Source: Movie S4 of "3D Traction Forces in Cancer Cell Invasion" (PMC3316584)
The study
The authors embed carcinoma cells of several lines in 3D collagen gels containing 1 µm fluorescent beads. They track bead displacements to compute the elastic strain energy that cell tractions store in the gel, and compare lines that differ in their ability to invade collagen.

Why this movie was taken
It is a time-lapse example of one cell of a line classed as invasive, MDA-MB-231 (written MDA-MD-231 in the caption), paired with a movie of a cell from a non-invasive line. Greyscale: brightfield image of the gel; the small scattered dots are probably the beads. White outline: cell shape. Coloured contour lines: relative change in strain energy density between two successive time steps, with blue for tension relaxed and red for tension increased (colour bar -0.50 to 0.50). The contours are computed, not a fluorescent signal. Single panel; time and approximate z position are printed above it. The clock runs from 0 to 340 min. Scale bar 50 µm.

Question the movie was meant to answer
How does the strain energy density around the cell change over time, and is there any relation to the cell's shape and position?

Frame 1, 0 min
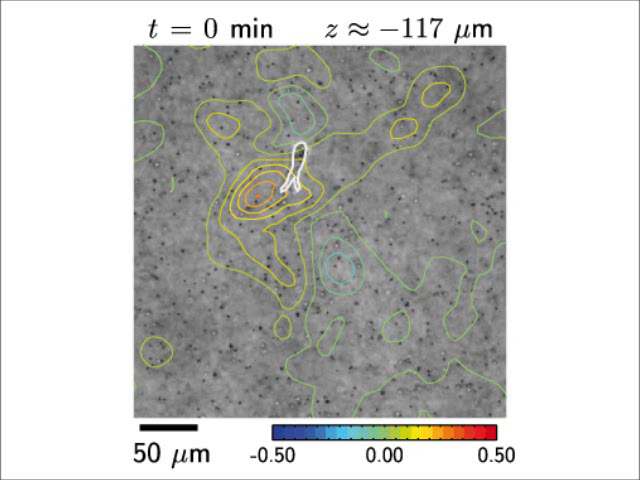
An MDA-MB-231 breast carcinoma cell sits inside a collagen network, which serves as both its foothold and its obstacle. In 3D matrices, such mesenchymal cells typically extend actin-driven protrusions, grip fibrils through integrins and pull on them by actomyosin contraction; the rear must then let go and the nucleus squeeze through the pores. Collagen stores this pull as elastic strain, which the embedded beads report through their displacement. The experiment asks whether loading and unloading of the matrix follow the cell's shape and position as it invades.

Now the cell is already polarised: it is a slender spindle about 45 µm long, forked at one end into two short processes that probably grip separate fibrils. The matrix is gaining strain energy around this forked end, most strongly about 20 µm to one side of it, consistent with protrusions pulling on fibres that carry force beyond the cell. Gel beyond the blunt end is relaxing slightly, perhaps as adhesions there weaken, but a similar patch nearly 80 µm from the fork has no obvious cellular cause. Weak, scattered changes elsewhere may be measurement noise. Because the contours show change rather than total strain, they cannot yet reveal which end bears more load, or which leads.

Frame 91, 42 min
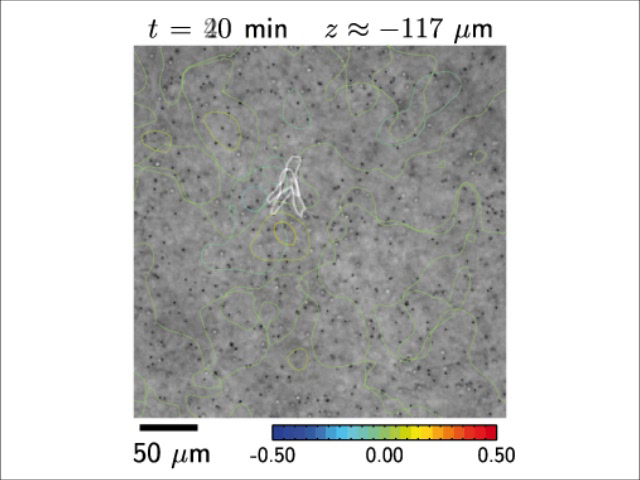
The cell is invading with its forked end in front, and its first step bears out the pull drawn at 0 min. No step precedes 0 min, so that map should describe the change from 0 to 20 min, and the beads agree: over this interval gel around the loaded patch moves about 0.6 µm toward it. In the same step the process nearest the patch grows about 15 µm toward it, its partner gains only about 5 µm, and the blunt rear follows by about 13 µm. Extension and loading coincide, as expected if new integrin grips carry actomyosin pull into the collagen.

A second, fainter outline, already blending in from 40 min, shows another step of about 10–12 µm, this time with the other process lengthening most. The rear therefore keeps letting go as the front advances, at roughly 0.5 µm/min, which settles which end leads. The modest gain about 25 µm ahead of the 20 min tips belongs to this second step, so similar advance comes with much weaker new loading. The incoming 40 min map shows slight relaxation beside the first process, but it concerns a step not yet seen. A distant patch that gained strain and then relaxed could be noise.

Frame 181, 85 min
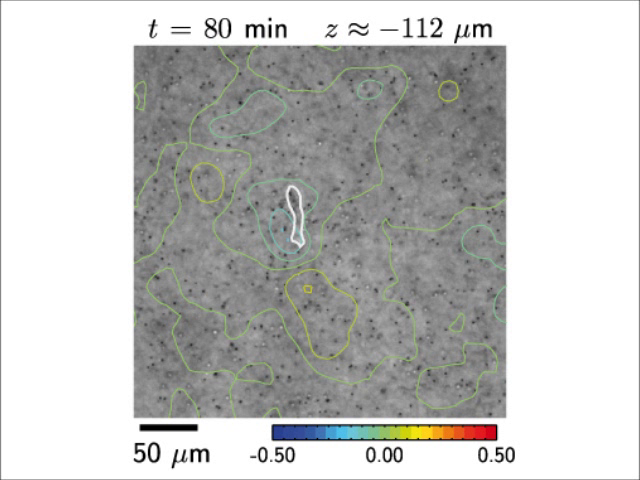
The cell gives up one of its two leading processes and moves by a stretch-and-pull step. Between 40 and 60 min the matrix beside that process relaxes slightly while the process disappears, as expected if its grip on the fibrils is lost. In the same step the surviving process reaches about 13 µm further while the rear barely moves, so the cell lengthens from roughly 40 to 50 µm. The rear therefore does not follow at a constant rate.

Between 60 and 80 min both ends advance about 13–15 µm. The map drawn with the 60 min shape belongs to this step: the matrix gains a little strain around the cell and in a band peaking about 40 µm ahead of its tip. The body is thus brought forward while gel ahead is loaded, consistent with actomyosin pull transmitted along fibrils.

The 80 min map shows relaxation beside the front half of the cell and a slight gain further ahead. It describes the step now starting, so it cannot yet be tied to a movement; if real, the cell would be holding new fibrils while letting old ones go.

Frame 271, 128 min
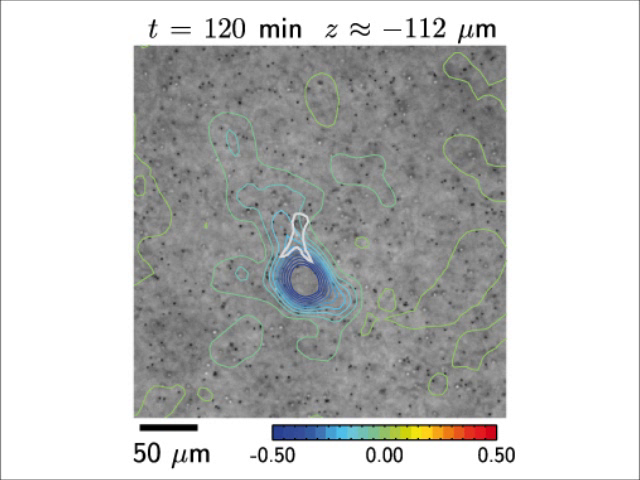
The cell draws up its rear and splits its front again, while the collagen ahead takes on only a little strain. From 80 to 100 min the front advances about 10 µm and the rear about 14 µm; in that step gel beside its front half relaxes and gel further ahead gains slightly, so the cell is probably releasing older grips while taking new ones.

From 100 to 120 min the front gains only about 2 µm and the rear moves up nearly 10 µm, shortening the cell from roughly 50 to 44 µm, with a slight strain gain ahead. The leading end spreads to nearly 30 µm, perhaps to find new grips, so the earlier choice of one process was temporary.

The map drawn with the 120 min shape holds the steepest change so far: collagen centred 15–20 µm beyond the tips relaxes to the bottom of the scale. It describes the step that starts here, and the beads, which barely gather or spread between 100 and 120 min, show that this release has not happened yet. Front detachment, reduced actomyosin pull, or fibrils yielding or being cut could each cause it; the tips holding still up to 120 min does not exclude any of them.

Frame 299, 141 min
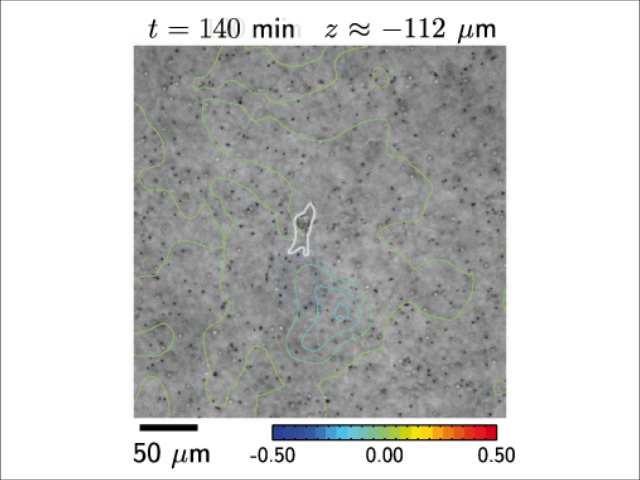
The cell loses its forward hold and begins to back out as the collagen ahead springs back. Between 120 and 140 min its forked leading end withdraws about 5 µm and narrows from roughly 25 to 18 µm, while the former rear tapers and reaches about 9 µm the other way. The cell stays near 45 µm long, so it has shifted backward rather than simply contracted.

The steep relaxation centred 15–20 µm beyond the old tips belongs to this step: beads around it move outward by about 0.5 µm. Release together with withdrawal favours lost grip or eased actomyosin pull at the front, although fibrils yielding or being cut remain possible and 20 min steps cannot show which came first. A weaker relaxation in the incoming map, nearly 60 µm from the tips, concerns the step now starting.

No strain gain accompanies the new rearward protrusion, so it is probably probing, or extending along the path already opened, without pulling much. One step cannot show whether polarity has truly switched.

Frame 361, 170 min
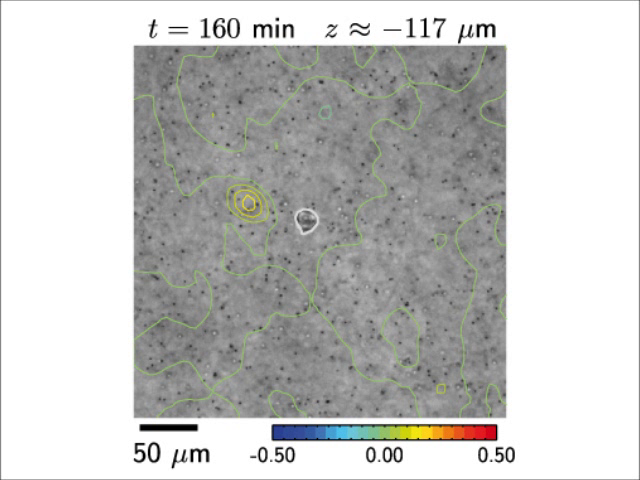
The cell gives up its spindle shape and rounds up, so it now has no clear front or rear. Between 140 and 160 min the forked former front withdraws about 18 µm and the new rearward process about 5 µm. Length halves from roughly 46 to 23 µm while the cell body nearly stays put, leaving only a small point on the former front side. With both ends collapsed, the earlier backing out looks like the start of this retraction rather than a reversal.

In this step the gel well ahead of the old front, nearly 60 µm from its tips, relaxes modestly. The withdrawing processes may have shed some remaining load, far less than in the previous release. Cortical contraction after grip loss could explain the rounding; turning along the depth axis, with the depth label shifting about 5 µm, or preparing for division are alternatives. In other collagen work, rounded MDA-MB-231 cells strain the gel more weakly and more evenly than elongated ones [PMC4909212].

The 160 min map shows a compact patch of matrix gaining strain about 50 µm to one side, in the step now starting. No visible process reaches it, so an out-of-plane protrusion, force carried along fibrils, or noise all remain possible.

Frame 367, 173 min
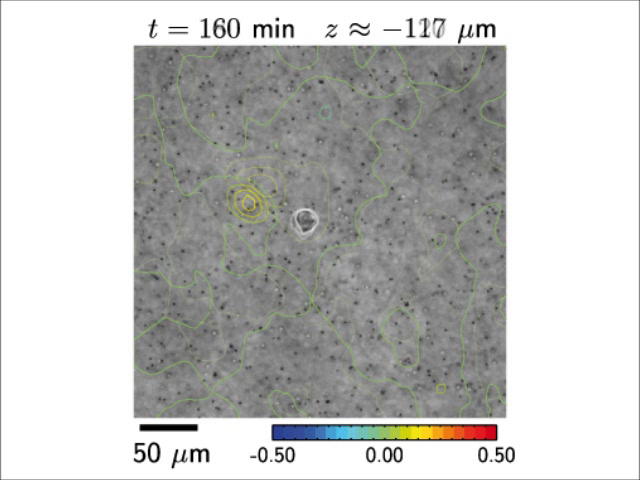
The cell stays rounded and almost in place while a compact patch of collagen nearly 50 µm to one side gains strain, so this loading comes without a visible protrusion. The clock still reads 160 min, but the next time step is already blending in: its fainter outline is about as compact, without a long process, and shifted only 2–3 µm. The patch describes this very step.

Cortical contraction acting through remaining adhesions, or thin processes out of the plane, could load the patch along fibrils. Beads in the plane do not gather around it, however, so measurement error is a real alternative. The depth label changes by only about 3 µm, so a large vertical displacement is not evident.

The incoming contours show another modest gain, peaking nearly 50 µm from the cell and about 20 µm from the first patch, with a weak outer contour that appears to reach around the cell. They concern a step not yet seen. Two successive gains in neighbouring gel make pure noise less likely, but do not show what is pulling.

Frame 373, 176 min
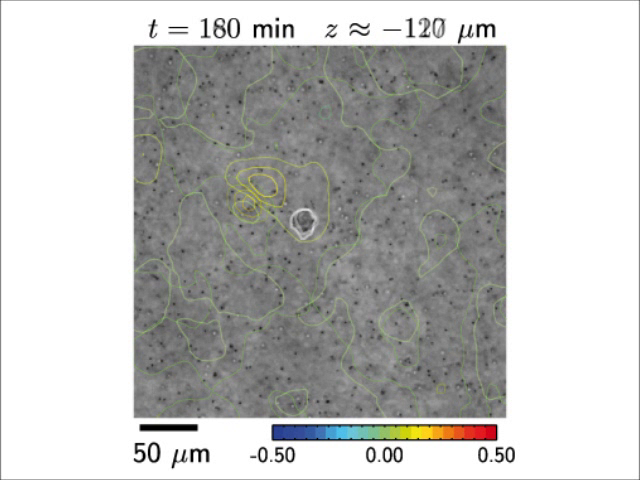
The cell is still rounded at 180 min, and whether it pulls on the collagen beside it is uncertain. The 180 min step, now dominant, shows a compact body about 25 µm across with only a small blunt point, facing roughly away from the loaded gel. Over the step just completed a compact patch gained strain with no matching process, so for this cell a compact shape does not mean a relaxing matrix.

The new strain gain is modest but broad: it peaks nearly 50 µm from the cell, and its weak outer contour encloses the cell. It describes the step that starts from this shape, so it is not evidence that the rounded cell has already loaded this gel.

The earlier patch lies at or just outside the new zone and shows no marked relaxation there, so it probably keeps its strain as loading spreads to neighbouring fibrils. Cortical contraction through remaining adhesions, a process that is out of the plane or about to form, slow fibril rearrangement and error all remain possible.

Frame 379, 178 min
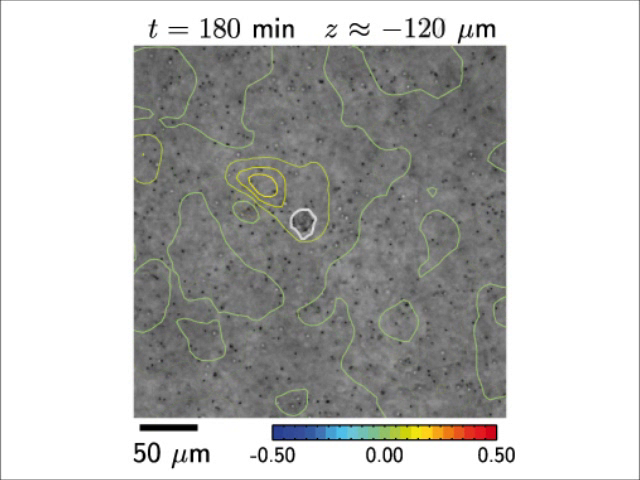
The cell does not visibly change here: the picture has only finished settling on the 180 min step. It remains a compact body about 21 by 26 µm, with one blunt point facing away from the loaded gel and no visible process reaching toward it.

With the 160 min contours gone, the collagen that loaded between 160 and 180 min shows close to zero change for the step now starting. It therefore probably keeps most of its strain while neighbouring fibrils take up more, as a continued pull would produce, though its source is unseen.

A weak gain of similar level to the contour enclosing the cell also appears roughly 140 µm away, with no visible cell there. That outer contour is therefore weak evidence of a link to the cell; the stronger peak nearly 50 µm away carries more weight.

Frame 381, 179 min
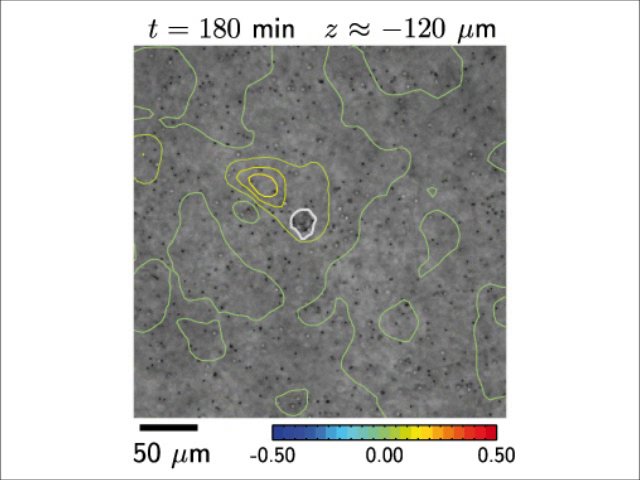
The cell and its surrounding collagen show no visible change here, because the movie is still holding the 180 min measurement. The cell stays compact, with its blunt point facing away from the strain gain nearly 50 µm off, and no new process appears.

This is not independent evidence that the cell paused for another minute, since the picture is the same time point and the contours describe the step that starts from it. Cortical contraction through remaining adhesions, a process out of the plane, slow fibril rearrangement and error therefore all remain possible sources of the gain. The next shape should be more telling: a process growing toward the loaded gel would tie the gain to the cell, while no change on that side would leave the source hidden or favour error.

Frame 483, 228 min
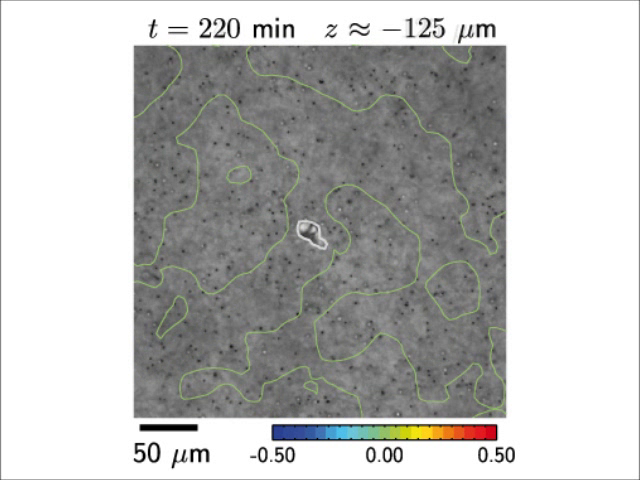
The cell leaves its rounded state, tries two opposite protrusions, then moves along only one. Between 180 and 200 min it stretches to about 40 µm, with one tapered process reaching about 13 µm toward the loaded side and the other pointing away. The gain drawn at 180 min belongs to this step, so gel about 30 µm beyond that process takes on strain as the process extends.

Between 200 and 220 min the process withdraws almost 20 µm, and the same gel relaxes. Meanwhile the other end and the cell body advance about 12 µm, so polarity now points away from that gel. Loading with extension and release with withdrawal suggest a brief grip that failed. The evidence is modest: beads in the plane shift by less than 0.1 µm on average around the patch, and a distant cell-free patch also gained and then relaxed, so error may contribute.

Re-extension with no second cell visible makes division an unlikely reason for the rounding. The nearly flat 220 min map concerns the step now starting and says nothing yet about this advance.

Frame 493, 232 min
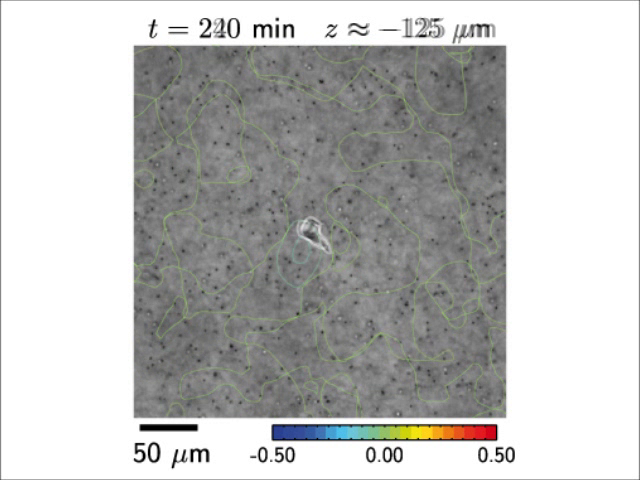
The cell lengthens its leading process while the collagen strain around it hardly changes. In the incoming 240 min step, the process tapers and reaches about 6–7 µm further, while the broad body end shifts only a few micrometres, so the cell stretches from roughly 31 to 37 µm. The nearly flat map drawn at 220 min describes this step, so the process is probably entering accommodating pores with weak or steadily balanced traction. A map of change alone cannot separate these.

The incoming contours show modest relaxation centred about 10 µm from one flank, with an outer contour overlapping the cell body. That closeness makes a cellular cause more plausible than for the distant patches. They concern the step that starts from the new shape; if real, adhesions along that side would be slipping or actomyosin pull weakening. On the opposite side any gain is barely above zero, so strong new pulling at the tip is not evident.

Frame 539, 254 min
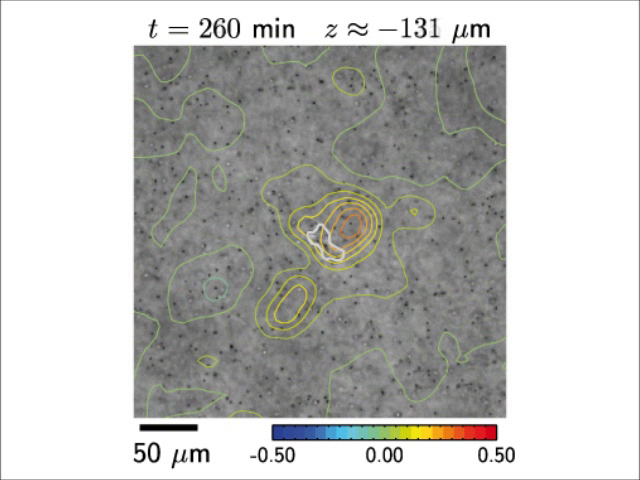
The cell takes another invasive step without loading the collagen further: gel along one flank even relaxes slightly. Between 240 and 260 min the thin process reaches about 12 µm further and swells from a taper into a blunt lobe, while the former body end follows by about 10 µm and becomes narrow and notched. Cell contents have probably moved into the process as the rear contracted and partly let go, and flank adhesions may have slipped as it did. The depth label also shifts by about 6 µm, so some movement may be vertical.

The map drawn with the 260 min shape holds the largest gain since the cell rounded up. Its peak lies about 20 µm from the flank opposite the one that relaxed, its contours overlap the cell, and a weaker gain lies about 50 µm away on the other side. It describes the step now starting, so the action behind it is not yet visible. Because the peak lies beside the lobe, not ahead of it, the pull may run sideways or out of the plane.

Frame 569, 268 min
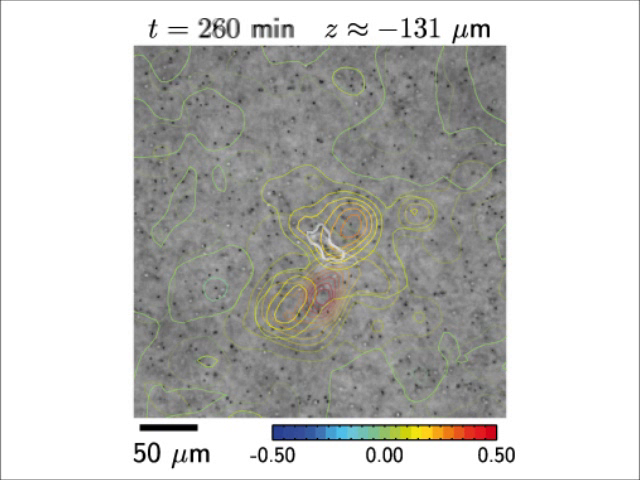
The collagen around the cell is in a phase of strong loading, but the movements behind it are only beginning to appear. The clock still shows 260 min, so the gain beside the flank describes the step now blending in. The incoming 280 min contours, which climb toward the top of the scale about 30 µm from the blunt lobe, ahead and to one side, describe the step after that.

The incoming outline is too faint to show a new process, so nothing here says whether strain rises before or with protrusion. Taken together, the two maps suggest that the pull moves from gel beside the flank to gel beyond the lobe, perhaps as actomyosin contraction works through new grips on fibrils.

The new peak lies between the lobe and the weaker gain seen earlier, and its outer contours enclose that patch; two successive gains there make real loading more likely than error. A protrusion out of the plane remains possible. Whether gel beside the flank keeps its strain cannot be judged until the old contours clear.

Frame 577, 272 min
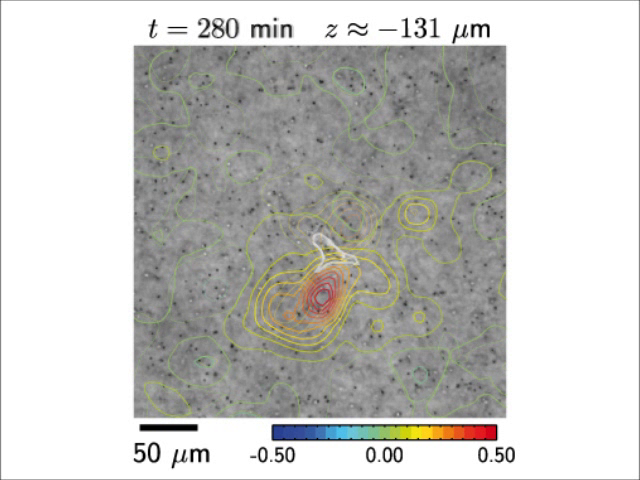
The cell forks its front while the collagen around it loads. In the 280 min step, the blunt lobe has become two pointed processes spread nearly 40 µm apart. One reaches about 12 µm past the old lobe, while the other emerges from the flank. The rear narrows and follows by less than 10 µm.

The gains drawn at 260 min belong to this step, and beads support them: gel around the main peak moves about 0.5 µm toward it. The weaker patch lies ahead of the new flank process, consistent with fresh integrin grips carrying actomyosin pull along fibrils. The main peak lies beside the cell rather than beyond either tip, so pulling is not confined to the visible tips. Protrusion and loading share one 20 min step, so their order is unresolved.

The map drawn with the 280 min shape is the strongest gain so far, about 20 µm beyond the flank process, and includes the neighbouring patch. It describes the step now starting. Gel beside the opposite flank is near zero in it, so the cell seems to add a forward pull without releasing the earlier load.

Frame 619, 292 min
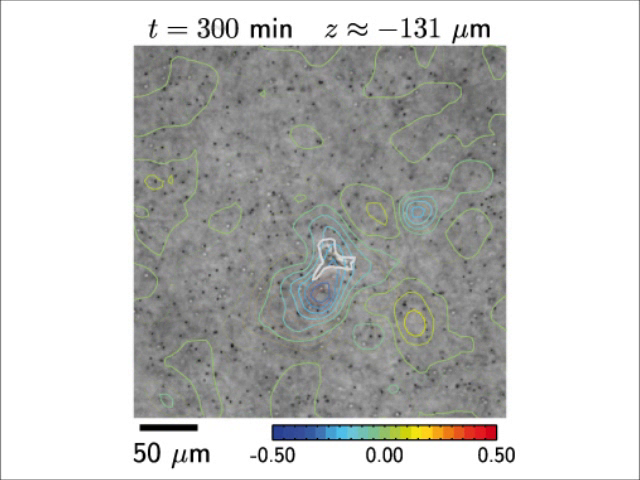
The cell shortens as it loads the collagen ahead more strongly than in any earlier step. Between 280 and 300 min the flank process reaches about 6 µm further, the other process blunts and draws back about 4 µm, and the rear moves up by about 5 µm. The cell goes from roughly 48 to 42 µm and becomes three-pointed.

The near-maximal gain about 20 µm beyond the flank process belongs to this step, and beads around it move about 0.4 µm inward. A shortening cell that gathers gel is what actomyosin contraction against firm grips should produce. Error may add to it, since a distant patch also gained.

The 300 min map shows steep relaxation almost exactly on that peak, spreading around the rear, with much less in the neighbouring patch. It describes the step now starting, so the strong hold is apparently short-lived, but the movement that goes with its release is not yet visible. Partial grip slippage, eased actomyosin pull, or fibrils yielding could each cause it.

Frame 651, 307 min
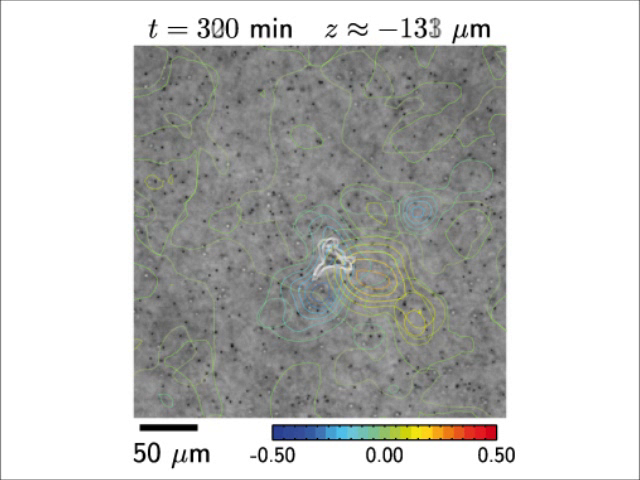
The cell eases its forward pull with only slight withdrawal. In the incoming 320 min outline, the flank and blunted processes have drawn back only about 2–4 µm and the cell shortens from roughly 42 to 38 µm. The relaxation drawn at 300 min belongs to this step, and beads around its centre move outward by about 0.15 µm. Partial grip slippage or weaker actomyosin contraction fits better than complete loss of the front, since no process collapses.

The incoming contours show a moderate strain gain that peaks about 20 µm past the blunted process and overlaps it, in a step not yet seen. They suggest that the cell will pull on fibrils beyond this process rather than on those it has just released. The loading extends to a patch about 75 µm from the cell that also gained weakly in the step now ending, consistent with force carried along connected fibrils.

The former peak does not rebound in the new map, so the unloading is unlikely to be a one-step error. The depth label shifts by about 2 µm.

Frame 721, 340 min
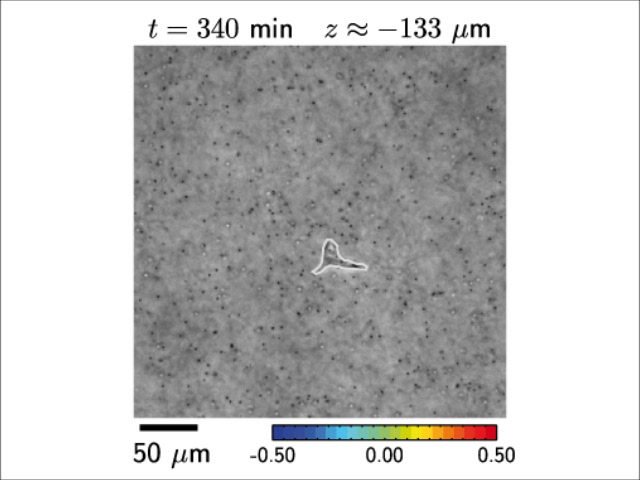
The cell lengthens its right-angled process into the collagen it is loading, while its other two points hold nearly still. The strain gain drawn at 320 min, peaking 20–25 µm beyond the short process, describes this step; by 340 min that process is a thin spike about 14 µm longer, and the cell spans nearly 50 µm. Actin-driven extension with actomyosin pull through new integrin grips would explain both, with the stationary points probably serving as counter-anchors. Beads in the plane do not gather toward this peak, however, so the load may lie partly out of the plane or include error.

No contours accompany the 340 min step, which means no measurement, not zero strain change: there is no later step to compare. Across the movie, bead motion follows each map in the step after its label and not in the step before. Read this way, the greatest release coincides with the front withdrawing after 120 min, gains often coincide with a process extending, and the strongest gain coincides with the cell shortening. Strain thus seems to follow protrusion and contraction, though one cell cannot prove this.

